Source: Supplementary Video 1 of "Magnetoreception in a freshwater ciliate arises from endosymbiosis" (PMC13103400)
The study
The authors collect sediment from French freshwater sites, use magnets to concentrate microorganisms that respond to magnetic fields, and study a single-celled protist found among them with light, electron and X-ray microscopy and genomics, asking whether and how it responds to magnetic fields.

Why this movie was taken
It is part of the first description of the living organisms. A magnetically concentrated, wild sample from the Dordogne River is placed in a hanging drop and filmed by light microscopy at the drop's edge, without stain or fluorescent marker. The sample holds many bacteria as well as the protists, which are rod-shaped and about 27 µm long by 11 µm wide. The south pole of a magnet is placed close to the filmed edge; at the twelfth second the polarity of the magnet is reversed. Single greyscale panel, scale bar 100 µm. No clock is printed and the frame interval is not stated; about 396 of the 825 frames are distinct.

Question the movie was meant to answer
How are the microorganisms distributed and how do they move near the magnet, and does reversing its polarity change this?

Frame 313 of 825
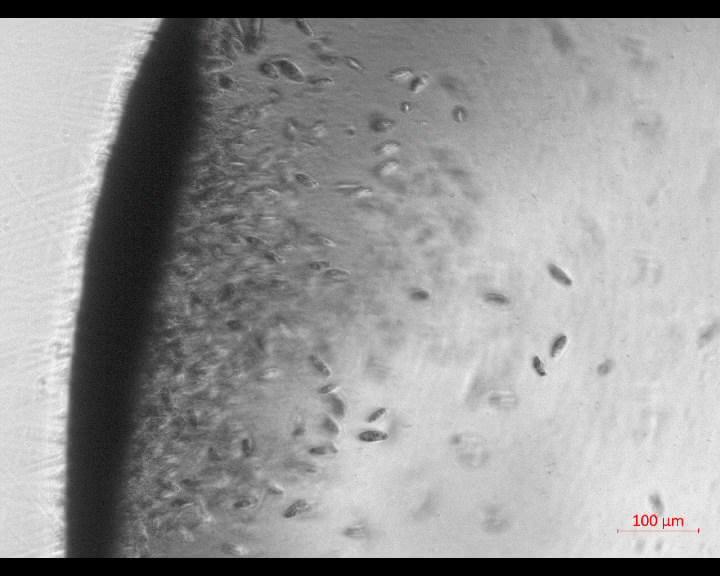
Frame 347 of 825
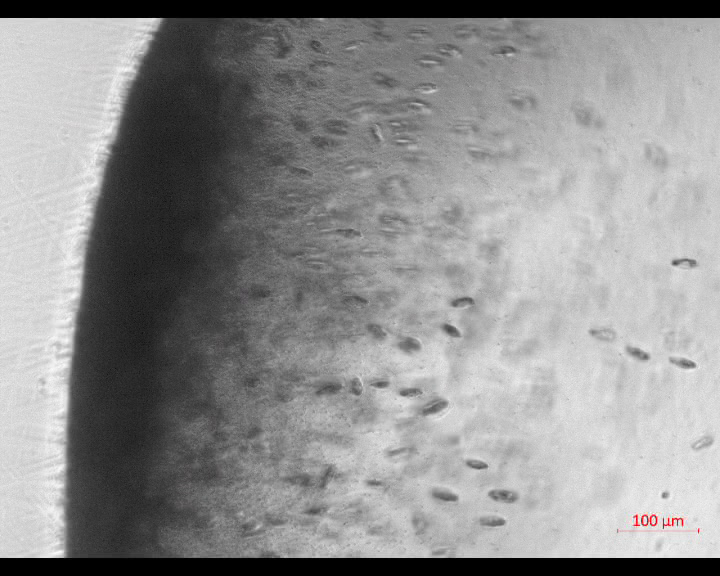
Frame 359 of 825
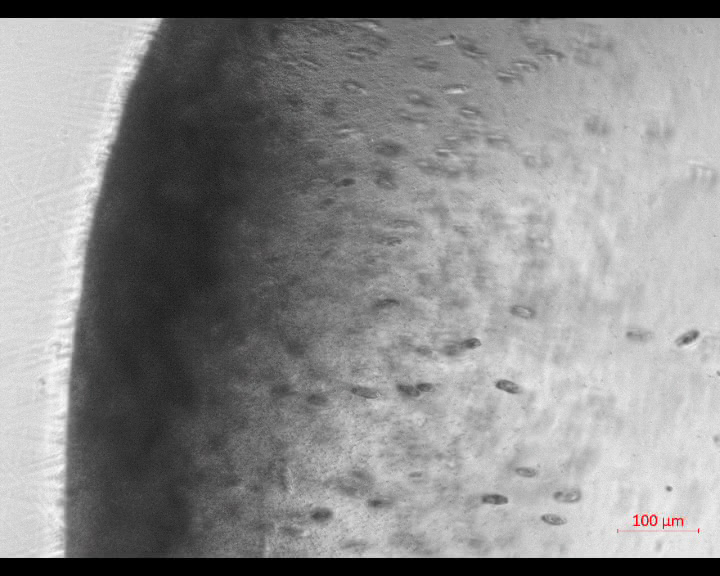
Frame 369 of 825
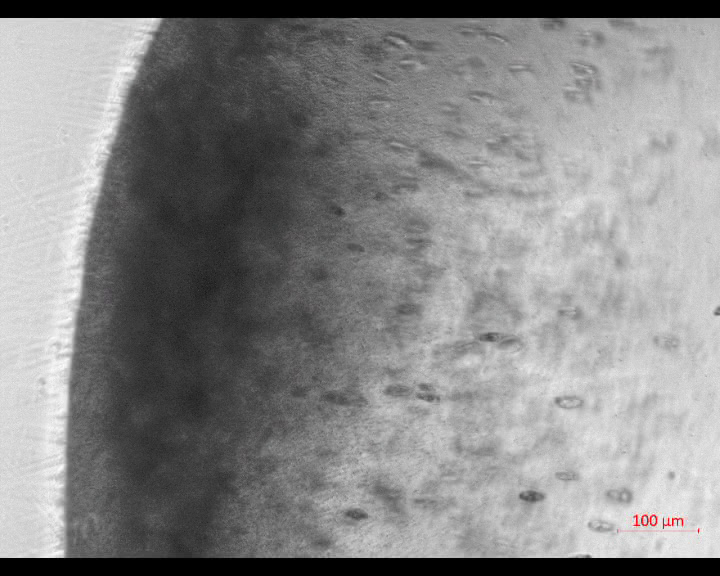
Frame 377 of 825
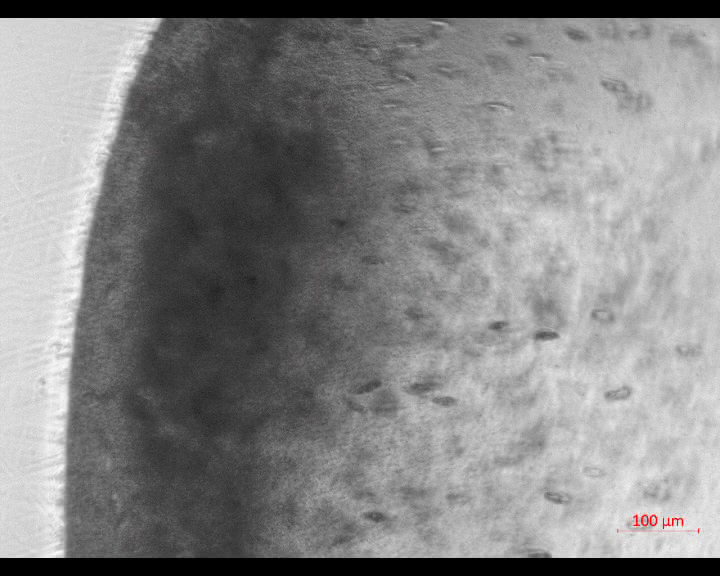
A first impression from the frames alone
Scattered protists turn together, line up across the meniscus and leave after the presumed reversal. Seen: for about 313 frames protist turns are unsynchronised. From about frame 317 the cells rotate through oblique or edge-parallel axes, and by 347-349 most lie across the meniscus and travel inward. Some cover 60-90 µm by frame 359, while a small moving speck among them shifts only about 10 µm. Established: magnetic torque sets heading and motility supplies thrust in known magnetotactic cells. Inference: most of these protists carry a net moment of one polarity (north-seeking if the stated pole is right) and swim under their own power. The source of the moment (own crystals, ingested bacteria or partner bacteria) cannot be seen.

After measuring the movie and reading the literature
Magnet reversal sends ciliates away from drop edge
After the magnet is reversed in this one movie, tracked ciliates go from swimming toward and away from the drop edge about equally to lining up and swimming away from it in about 96% of measured steps, as the source paper already says without numbers.

What cannot be tested comes first. The movie has one reversal, no clock, no displayed field, no killed or isolated cells and no beads. It shows a directional response; magnetic torque and self-propulsion are inferred.

Before the flip, tracked ciliates at the drop edge swim inward and outward about equally (inward fraction 0.505 ± 0.094) with weak axial order (S 0.22 ± 0.10). Order is lowest around frames 313-328 (0.09-0.14), when single cells pass through edge-parallel axes. In 337-361, S is 0.74 [0.62-0.82] and 0.96 [0.92-0.99] of steps are inward, over 57 tracks; before, 0.22 [0.05-0.41] and 0.38 [0.23-0.54] over 44 tracks. The first reader's observation is confirmed, with turning in one followed cell starting near 305. The response is not total later: order falls to 0.52-0.78 after 385, and in the far interior at 400-456 only 0.58 of steps are inward (9 tracks).

Individual turning is less general than the first reader's wording suggests. Three hand-chosen cells rotate about 170-185°, but strict automatic counts give 3 of 11 tracks above 90°, and a neighbour moves inward with only about 40° of rotation.

The meniscus is fixed and repeated frames fall elsewhere. Flow is harder to exclude: the bacterial front advances at about 3.4 µm per frame, close to the ciliates' 2.5-4.3. One speck does not drift inward, but its nature is unknown. Departure away from the magnet argues against gradient pulling (inference). Torque plus active swimming remains the best explanation, about 90%.

The paper already reports the response to reversal as active magnetotaxis, describes ping-pong motion and states the reversal in the caption. It attributes the moment to magnetite-forming endosymbionts, which the movie cannot show. Only Fig. 1 was opened; no motion measurement was found in the passages and supplements read.

A possible addition, that excursions before the flip are backward swimming, rests on 4 of 4 detected reversals in 58 tracks. The head-marker check agrees in 1 of 3 cells and disagrees in 2, so I give it 15%. Comparable shuttling is known in multicellular magnetotactic prokaryotes. No opened movie repeats the reversal; Videos 2 and 4 keep a steady texture axis. The finding is real but already reported, so interest is low.

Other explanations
Bulk flow carried by the departing bacteria (6%): for, similar front speed (3.4 µm/frame) and timing; against, speck without inward drift and turning before the front spreads. A contribution to speed cannot be excluded. 
Spontaneous synchronised escape or reaction to oxygen or bacteria (3%): not seen in the first 300 frames. 
Passive pull by the magnet gradient (<1%): wrong direction, by inference. 
Stage drift, focus or splice (<1%): checks. 
Transient moment from grazed bacteria: not separable in the movie; argued against by the paper's microscopy.

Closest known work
PMC13103400 (opened): the same movie and the same conclusion, in words; only the numbers here are added. 
PMC11480751 (opened at passages): back-and-forth 'escape' or 'ping-pong' motility of multicellular magnetotactic prokaryotes along field lines at a drop edge, modelled with magnetic torque plus sensing. Same kind of motion, different organism; not a polarity flip on a ciliate. 
PMC8288953 (opened at passages): review of microbial magnetoreception. 
PMC3861366 (abstract only): magnetic moment from trajectories of bacteria. 
PMC13291255 (header only): author correction, content not read. 
The 2019 marine euglenozoan paper was not found or opened. Left as new: quantification, plus an untested suggestion about which end leads.

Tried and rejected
One common sense of rotation: not supported; mean 1.58 ± 0.71 deg/frame at 301-312 and about 0.8-0.9 after, against a baseline SD of 0.8, with opposite turns present. Universal half-turns: not supported (3 of 11 >90°). Turn time as a measure of moment: no clock, field or flip duration. First speck track locked onto scale-bar text; redone with a noisy result. Structure tensor on the main movie: weak coherence, 0.04-0.22 before the flip, peak 0.34 at 349, 0.03 by 391. Head identification by dark granules: inconsistent.

